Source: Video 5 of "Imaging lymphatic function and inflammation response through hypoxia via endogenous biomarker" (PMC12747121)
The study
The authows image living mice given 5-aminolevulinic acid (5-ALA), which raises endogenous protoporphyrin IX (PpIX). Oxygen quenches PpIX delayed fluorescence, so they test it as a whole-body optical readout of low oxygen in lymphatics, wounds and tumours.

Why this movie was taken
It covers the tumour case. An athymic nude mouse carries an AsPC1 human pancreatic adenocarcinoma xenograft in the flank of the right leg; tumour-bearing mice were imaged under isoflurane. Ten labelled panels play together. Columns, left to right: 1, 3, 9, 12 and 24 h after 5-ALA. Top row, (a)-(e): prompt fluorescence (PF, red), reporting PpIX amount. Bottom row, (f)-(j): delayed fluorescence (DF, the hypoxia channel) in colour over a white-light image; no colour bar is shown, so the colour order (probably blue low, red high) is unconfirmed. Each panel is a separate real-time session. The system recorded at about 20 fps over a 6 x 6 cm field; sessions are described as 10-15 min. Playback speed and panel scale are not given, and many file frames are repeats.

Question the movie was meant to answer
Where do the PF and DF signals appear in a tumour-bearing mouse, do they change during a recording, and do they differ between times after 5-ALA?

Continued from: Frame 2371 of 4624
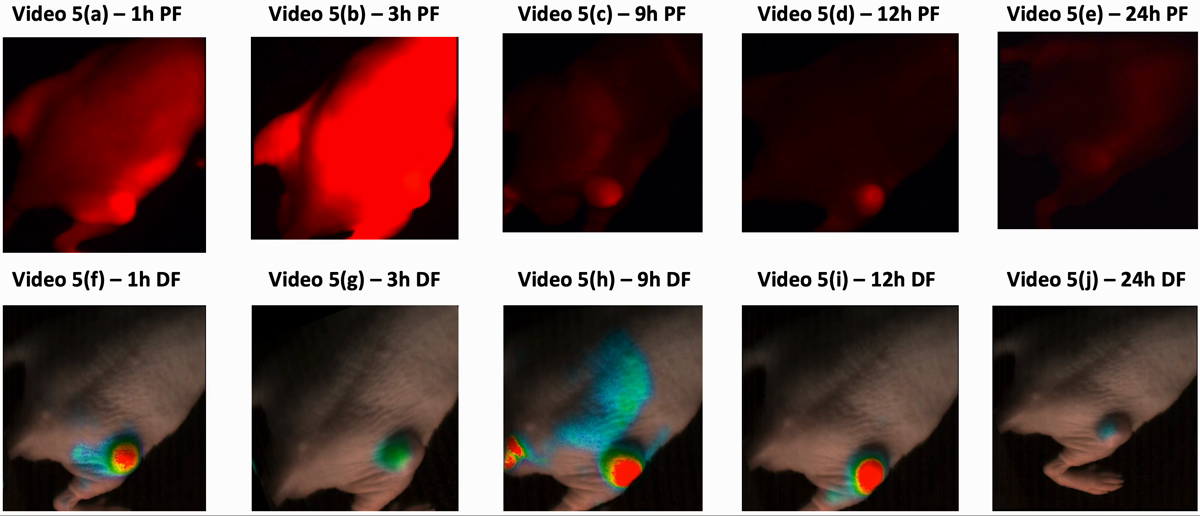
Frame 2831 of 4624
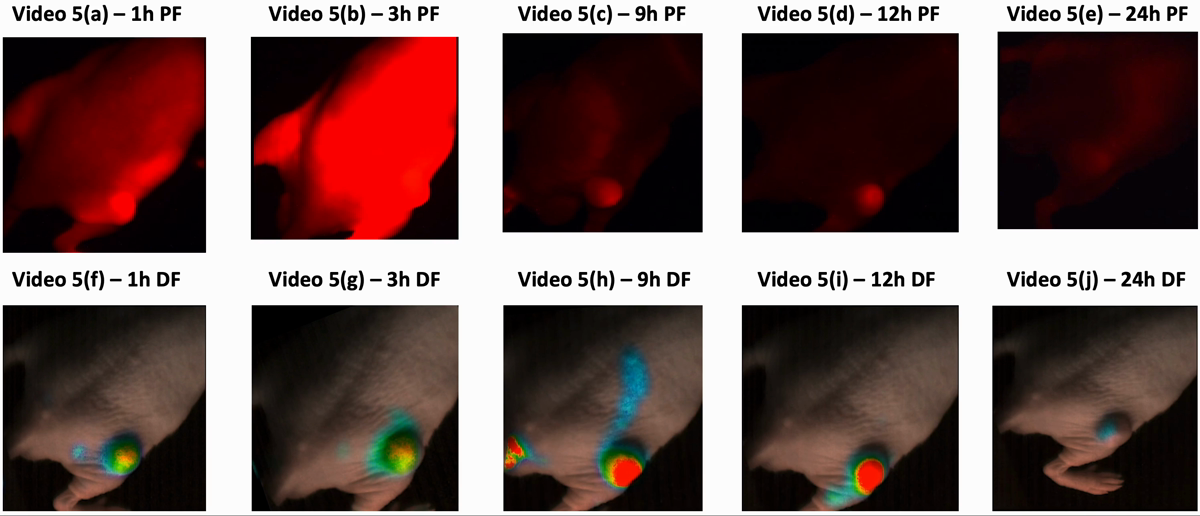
Flank tissue in the 9 h mouse probably loses oxygen slowly within one recording and is never seen to recover. DF runs through the same sequence, from narrow track to islet, curved band and broad patch reaching the far side of the tumour, then resets to the track. The 1 h, 3 h and 12 h clips reset in the same way, each at its own interval, so the panels are replaying independently.

Within one 1 h pass, DF is widest over leg and flank at the start, then withdraws to the core and the spot beside it. Both then drop out sharply, and recover together with a faint flank patch to about half the earlier core area before dipping. Oxygen probably improves and then worsens again, and the recovery argues against simple bleaching. Within one 3 h pass, the core starts strong after a restart, DF spreads into the flank, the spread contracts while the core briefly brightens, and only then does the core fade. Flank thus loses DF before tumour, as faster reoxygenation of normal tissue would predict, although saturated PF, photobleaching and display thresholds limit this. The 12 h core stays strong while leg DF builds before each reset. At 24 h, weak tumour DF waxes and wanes; PF drifts slightly down at 9 h and is otherwise stable.

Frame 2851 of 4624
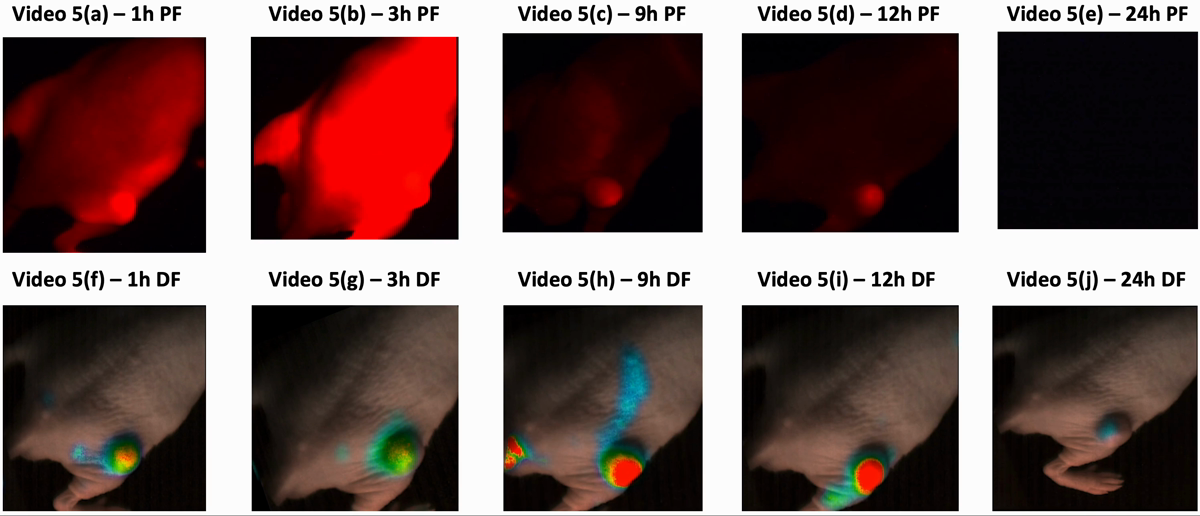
The 24 h mouse has not suddenly lost its remaining PpIX. Its PF goes completely black while weak DF from the same pigment persists unchanged in the xenograft, so this is another recording or playback gap, like those at 1 and 9 h. Just before it, faint PF lay in the tumour, the leg and a diffuse band of the flank, yet DF came only from the tumour. The xenograft is therefore probably still short of oxygen a day after 5-ALA, with its DF limited by how little pigment remains, although flank DF could sit below the display threshold.

At 3 h, the tumour core's DF weakens slightly, continuing its gradual fade and fitting slow reoxygenation, with saturated PF still unable to exclude pigment loss. At 12 h, leg DF strengthens modestly under steady PF, suggesting a little less oxygen there while the core holds. The 9 h track widens slightly; 1 h changes little.

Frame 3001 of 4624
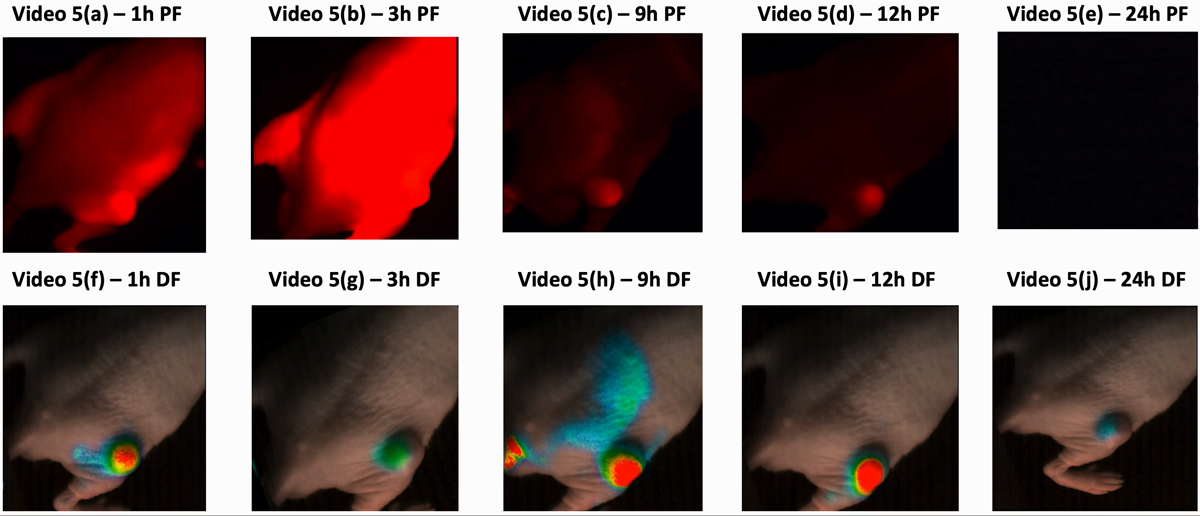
Flank tissue in the 9 h mouse probably loses oxygen across a whole region, with the former track leading. DF along the track strengthens as it widens, first with the islet, then the curved band, then a broad patch with a trace beyond the tumour. A region sinking together through a display threshold would look like this, and because the track follows a PF-rich band, it would cross that threshold first even at equal oxygen. A front moving along a lymphatic would not look like this. PF does not rise, but this is the familiar sequence again, so it adds no independent episode.

The 3 h tumour's DF drops quickly, losing the rim and the remaining surrounding signal after its bright centre has already dimmed, then holds at a weak remnant. This fast step falls in the middle of the clip rather than at a restart, so reoxygenation may be real, with pigment loss unexcluded.

At 1 h, a restart puts DF over leg and flank, which then withdraws toward the core, in the earlier order under steady PF. At 12 h, leg DF eases slightly, then disappears in a single step to the opening pattern while the core holds; that step is a restart, so leg reoxygenation is not shown. At 24 h, tumour DF grows while PF remains black.

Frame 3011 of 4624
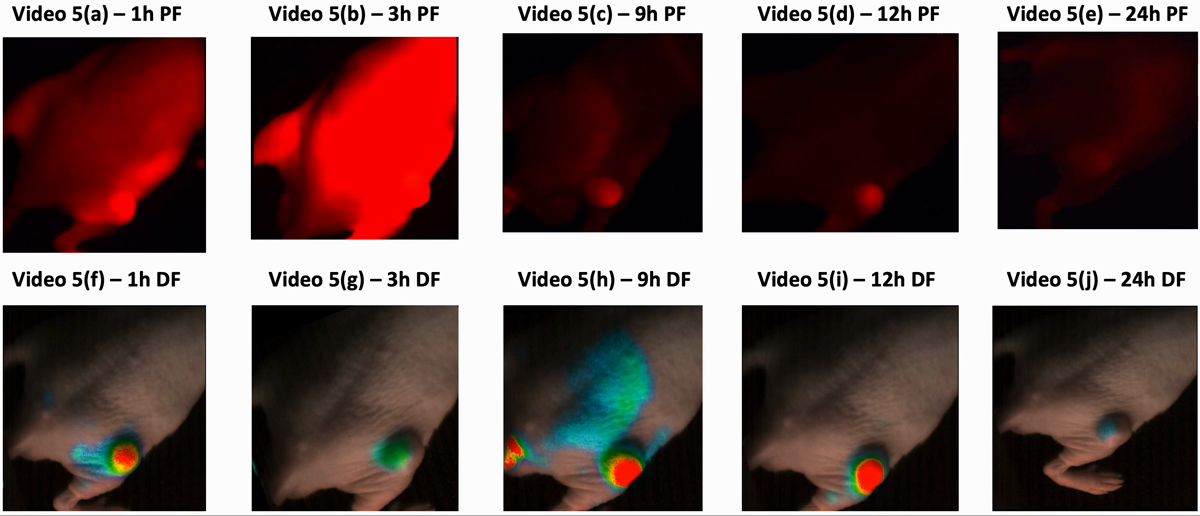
The 24 h mouse still holds its residual PpIX: PF returns in one step across the tumour, leg and flank, confirming that the blackout was a recording or playback gap. Tumour DF does not rise with it; its visible area shrinks by about half, part of the waxing and waning seen throughout that session's clip. The returning PF shows the xenograft only modestly above a band of flank running up from it, a weaker contrast than at 9 and 12 h. The tumour has therefore probably lost most of its PpIX excess through conversion to heme or clearance, though panel scaling is unknown. Because that flank band carries nearly as much PF but no visible DF, low oxygen remains the better explanation for DF being confined to the tumour, within the limits of the display threshold.

At 9 h, the flank patch widens a little more and DF strengthens along the body edge beyond the tumour with no rise in PF, continuing the familiar replayed sequence. The 1 h pattern changes little, and the 3 h remnant and 12 h core hold.

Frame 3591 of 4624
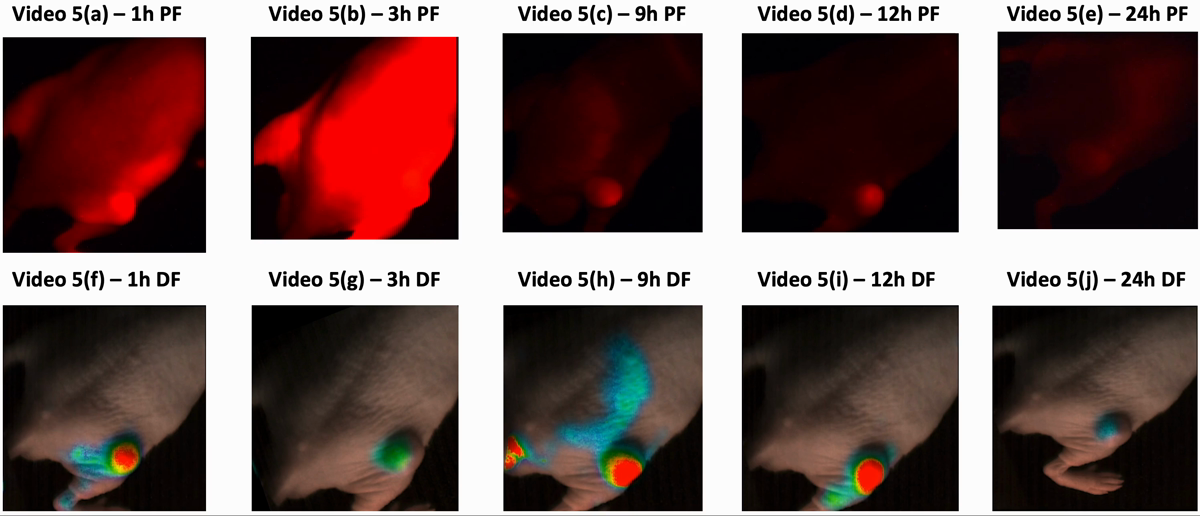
Tumour and flank in the 9 h mouse probably lose oxygen together within a single recording. DF resets to a broken track, grows through islet and band to a broad patch beyond the tumour, resets again and reaches the curved band. As the flank fills, the tumour's strongest DF zone also enlarges by about a tenth, so the core takes part slightly despite display saturation. A shared fall in perfusion or breathing fits, although the sequence is again a near-exact replay. PF meanwhile drifts down in the flank, and less in the tumour, which is the wrong direction for PpIX to drive the rising DF and suggests slow bleaching or clearance.

Within the 1 h pass the early trend is opposite: flank, leg and then core DF fade before core and spot partly recover. The later jump in core and leg is a restart. At 3 h the core is reset to strong, the flank signal spreads and contracts, and the tumour falls to its remnant. PpIX photochemistry consuming oxygen under the imaging light could raise DF at 9 h, but falling DF at 1 and 3 h makes it a poor general explanation. At 12 h, leg DF builds and resets while the core holds; at 24 h tumour DF swells and shrinks about threefold.

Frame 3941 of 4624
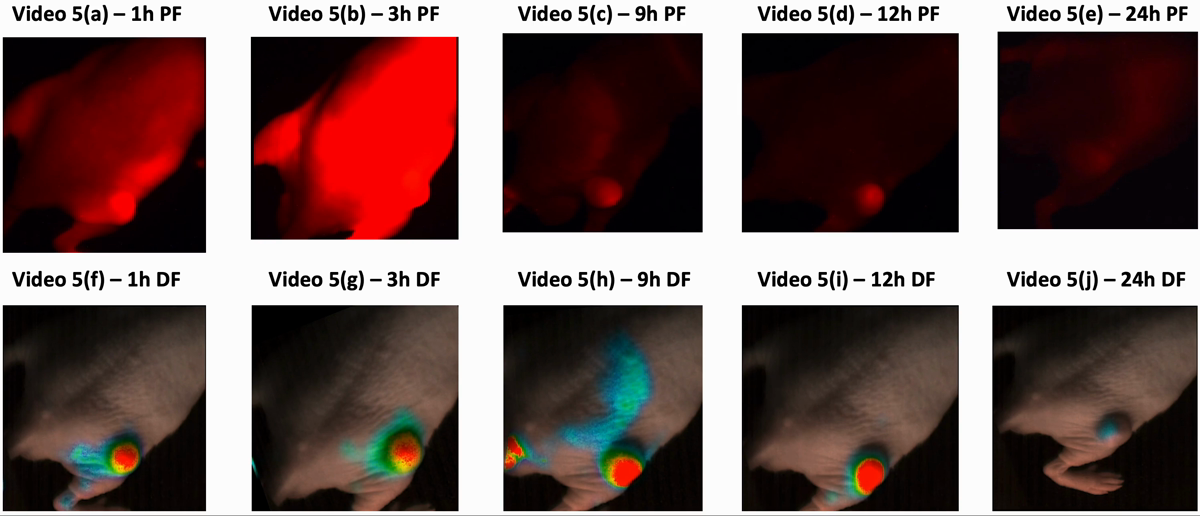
Tumour and nearby normal tissue in the 1 h mouse probably share part of their oxygen supply. The core and the spot beside it lose DF together, then recover together, and a faint flank patch appears as they peak and vanishes as they dip again. PF holds steady in the tumour, so a common change in perfusion or breathing is the simplest reading. The much stronger core and leg DF that follow arrive with the clip's restart and cannot be set against the earlier flank signal.

At 3 h, a faint far-edge patch, probably at the tail end of the body, shows while the tumour is still a weak remnant, so distant tissue need not follow the tumour. The strong core then returns in one step, its opening state, after which DF spreads into the flank and later contracts while the core stays strong. Saturated PF limits this reading.

At 9 h, the flank fills, resets to the track and regrows to the same broadening patch, another replay, while flank PF stays slightly below its earlier level. The 12 h leg signal builds and resets while its core holds. At 24 h, tumour DF shrinks to about a third and begins to regrow.

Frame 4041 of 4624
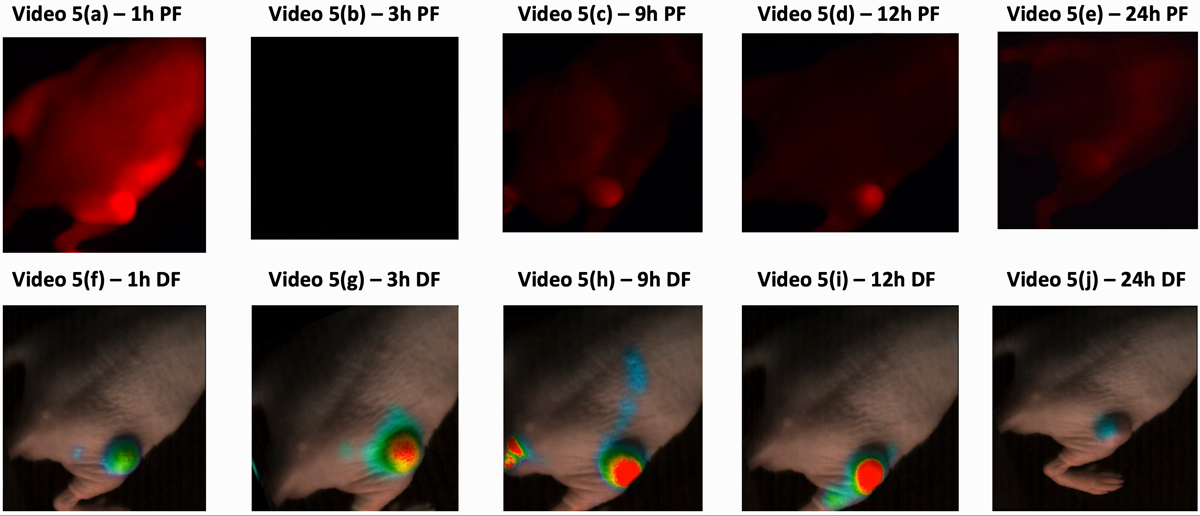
Flank tissue in the 9 h mouse again fills with DF, which spreads beyond the tumour before resetting to the broken track. PF goes black during the filling and returns about a fifth dimmer across the whole animal at about the moment DF resets. The timing looks coincidental: the PF and DF clips have been looping independently, and an earlier PF gap here ended without any DF reset. Dimming everywhere at once is more likely returning illumination or playback than PpIX loss.

Oxygen in the 1 h xenograft probably rises: core DF eases slightly, then falls sharply with the spot beside it, and does not regain its strength. PF in the tumour is unchanged, so pigment loss is unlikely. Only a band of tissue beside the tumour brightens in PF, by about a tenth, which small movement or lighting could cause and which is no sign of general PpIX synthesis.

At 3 h, PF dims over the lower flank and leg in one step, then goes black while tumour DF persists. The blackout is another gap; the dimming is too sudden for PpIX metabolism and probably reflects illumination or movement. At 12 h, leg DF strengthens while the core holds; at 24 h, weak tumour DF expands.

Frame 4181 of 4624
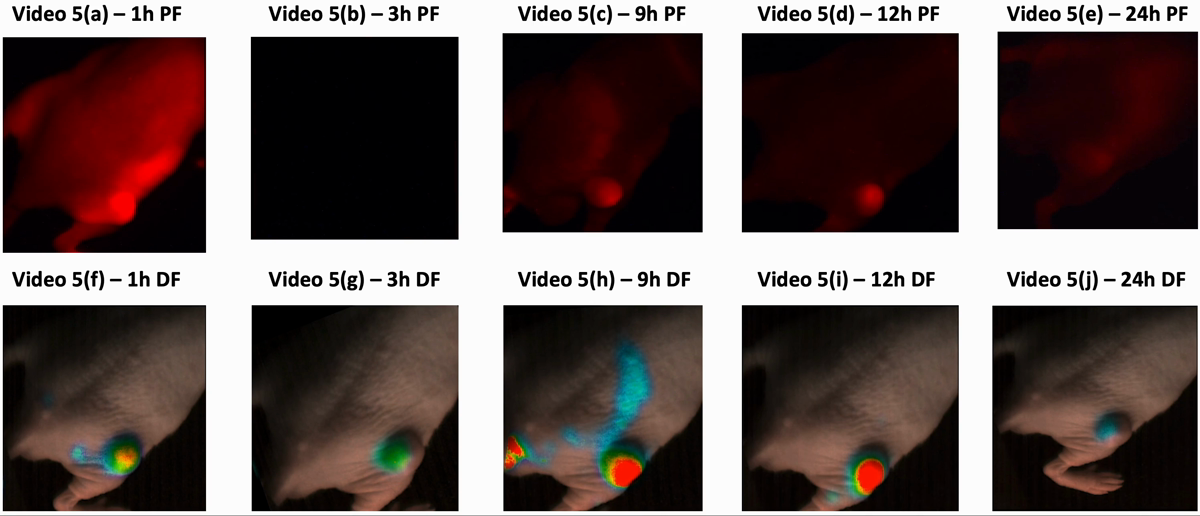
The 3 h tumour core loses DF before its rim does: after the broad flank spread has already gone, the core fades in steps while signal around the tumour edge holds, then the rim collapses and a weak remnant levels off. A reoxygenation front moving in from well-perfused tissue should clear the rim first, so this step fits that idea poorly; a core with more PpIX to bleach, or oxygen improving inside the tumour, would fit as well. PF is black throughout, so pigment loss cannot be checked. Because the core's abrupt returns are clip restarts, nothing in this session shows recovery, and photobleaching remains possible.

In the 1 h mouse, core DF and the spot beside the tumour rise quickly under steady PF, and faint flank patches appear with them; all then dip together, the core to about half. Flank and tumour can therefore lose and regain oxygen together, consistent with a shared supply.

At 9 h, the track widens and the islet forms again, another replay. At 12 h, leg DF resets in one step to its opening pattern, then begins to return, while the core holds. At 24 h, tumour DF shrinks by about half and regrows.

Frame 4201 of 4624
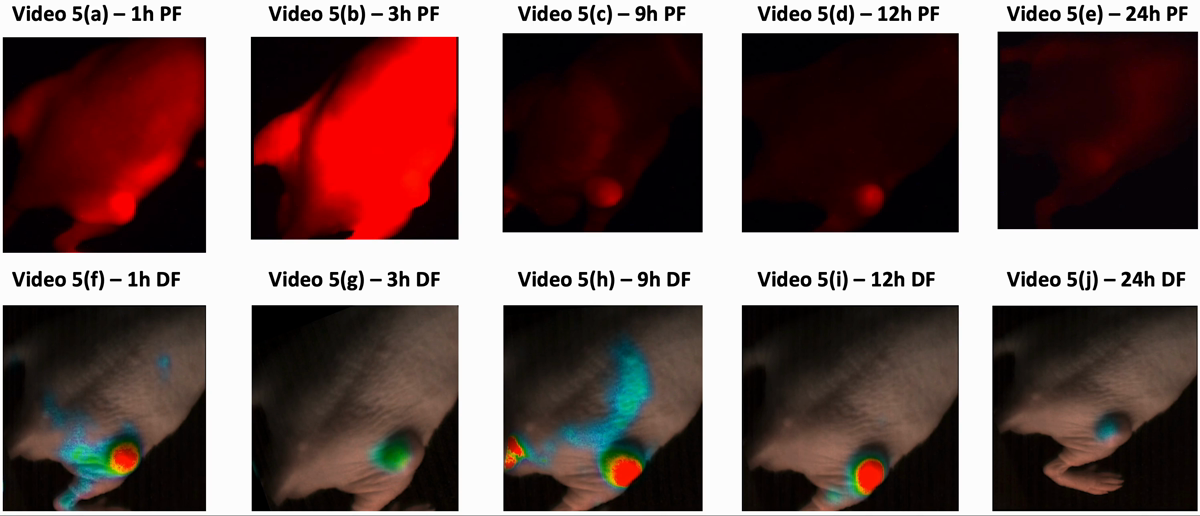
Tissue around the 1 h tumour appears to be short of oxygen, but the jump that shows it is a clip restart. DF abruptly strengthens in the xenograft core and spreads over the leg and lower flank, with a faint patch far up the body, exactly as in the clip's other openings. Tumour PF does not change, and only the band beside the tumour dims by a few percent, so PpIX amount does not explain the difference and there is no evidence here of continued PpIX build-up. What remains informative is the contrast within a pass: the same pigment gives wide DF at the start of the recording and little later on, which favours improving oxygen.

The 3 h mouse kept its PpIX: PF returns at once, largely saturated, while tumour DF remains a weak remnant. An unsaturated margin of the leg returns at almost the level it had before the gap. Gross pigment loss is therefore unlikely and reoxygenation remains plausible, although saturation and imperfect clip pairing still leave room for some photobleaching in the tumour.

At 9 h, the track broadens and joins the islet in the familiar replay; 12 and 24 h hold.

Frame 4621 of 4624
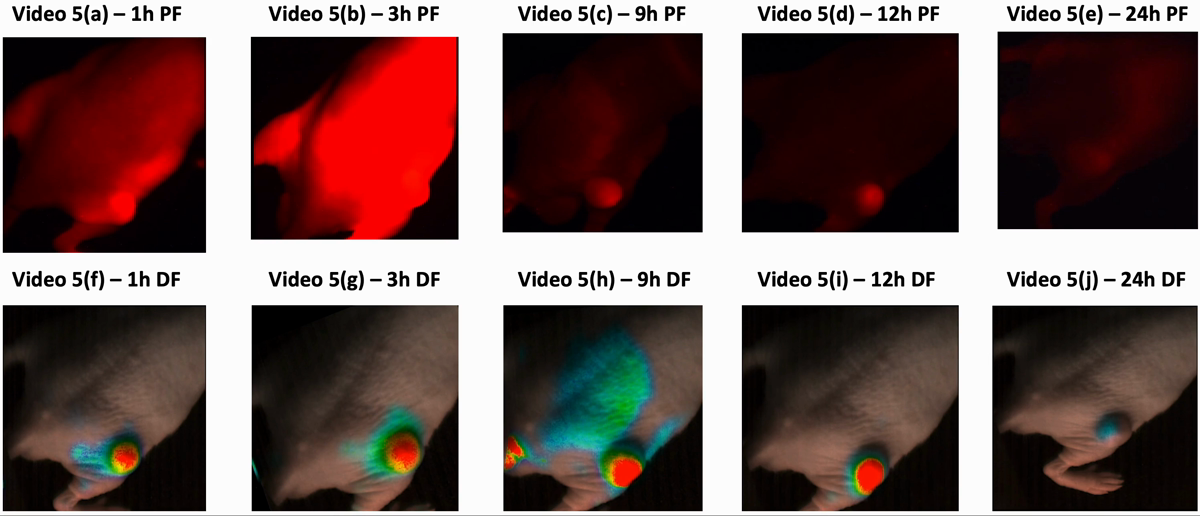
Oxygen shortage at 9 h is probably regional and develops slowly: DF fills the flank and passes beyond the tumour, resets to the track, then regrows through islet and curved band to the same broad patch. PF steps up partway through to its level at the start of the movie, probably the PF clip restarting. That reveals how far PF had drifted down during its own recording, by about a seventh in the flank and less in the tumour, so PpIX was slowly falling and cannot account for the DF growth. This is still a replay, not a new episode.

In the 1 h mouse, core DF falls sharply with the spot beside it, both recover together with faint flank patches, then dip; strong core and leg DF return only with the restart, after which leg DF withdraws again. Tumour PF is unchanged.

At 3 h, the far-edge patch again shows during the remnant, before the clip restarts with a strong core; flank DF then contracts while the core stays strong. Leg DF at 12 h builds and resets beside a steady core; weak 24 h tumour DF swells and shrinks about threefold.

Overall, low oxygen probably persists most in tumour and varies around it, while PpIX distribution shapes where DF first shows and its decline limits late DF. Separate sessions and replay prevent comparing oxygen between hours or counting cycles.

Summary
Cells convert 5-ALA to PpIX. Prompt fluorescence (PF) reports the pigment's amount, while delayed fluorescence (DF) survives where little oxygen quenches it, and also scales with PpIX. At 1 h PF was widespread, and DF marked the xenograft, a spot beside it and varying parts of the leg and flank. At 3 h PF saturated across the flank; tumour DF went from a strong core with flank spread (frames 61, 1431) to a weak remnant (2371, 3591). At 9 and 12 h most normal-tissue PF was lower but the tumour stood out, and its DF core stayed strong. The 9 h flank filled from a narrow track (1) to a broad patch (1221, 4621), first along a band holding about twice the PF of nearby skin. At 12 h leg DF built up within each pass. At 24 h both signals were weak, with DF in only part of the tumour. Every DF clip loops, from about 220 to 625 file frames, and the abrupt 9 h and 12 h losses and the abrupt 1 h and 3 h returns are restarts. Only the changes within one pass are usable. PF blackouts were recording or playback gaps.

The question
Partly answered. Location is clearest: PF is broad early and tumour-weighted by 9 and 12 h, whereas DF centres on the xenograft at every time and sometimes includes leg, flank or the rear body edge (1, 4621). Within one pass, DF withdraws and partly recovers at 1 h, spreads then fades at 3 h, grows steadily at 9 h, builds in the 12 h leg, and swells and shrinks two- to threefold in area, though weakly, at 24 h. PF shows no comparable swings: tumour PF at 1 h is constant, and 9 h PF drifts down by about a seventh in the flank while DF grows. PF and DF clips loop independently, so they cannot be compared frame by frame. The hours look different, with weak signals at 24 h, but separate sessions, unknown scaling, 3 h saturation and replay prevent ranking oxygen between them. At 3 h, reoxygenation and photobleaching are not separated.

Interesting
1. The 9 h flank fills as a region (1, 1221, 4621) without a PF rise, and the former track coincides with the PF-rich band. Regional oxygen loss made visible first where PpIX is highest fits better than lymph transport. Confidence is moderate for regional change and for the PpIX effect, low for the cause of oxygen loss. Test with unlooped, co-registered DF/PF ratios, laser speckle, an oxygen probe, inspired-oxygen steps and an injected lymph tracer.

2. The discrete 1 h spot beside the tumour outlasts leg and flank DF, then falls and recovers with the core (1691, 1791, 4181). It may be a draining node, as the study's legend suggests for this time, or poorly supplied skin. Confidence is low. Test with a co-injected tracer, dissection and pimonidazole histology of the spot and the tumour.

3. The 9 h rear-end focus has very strong DF and PF about three times that of nearby skin (1, 4621). It is probably at the tail base, where tumour-free mice of the same study also show DF, so it need not be tumour-related; poorly perfused tail tissue or excreted porphyrin are both possible. Confidence is moderate for its place, low for its nature. Test by widening the field, cleaning and repositioning the animal, warming the tail, then spectroscopy and dissection.

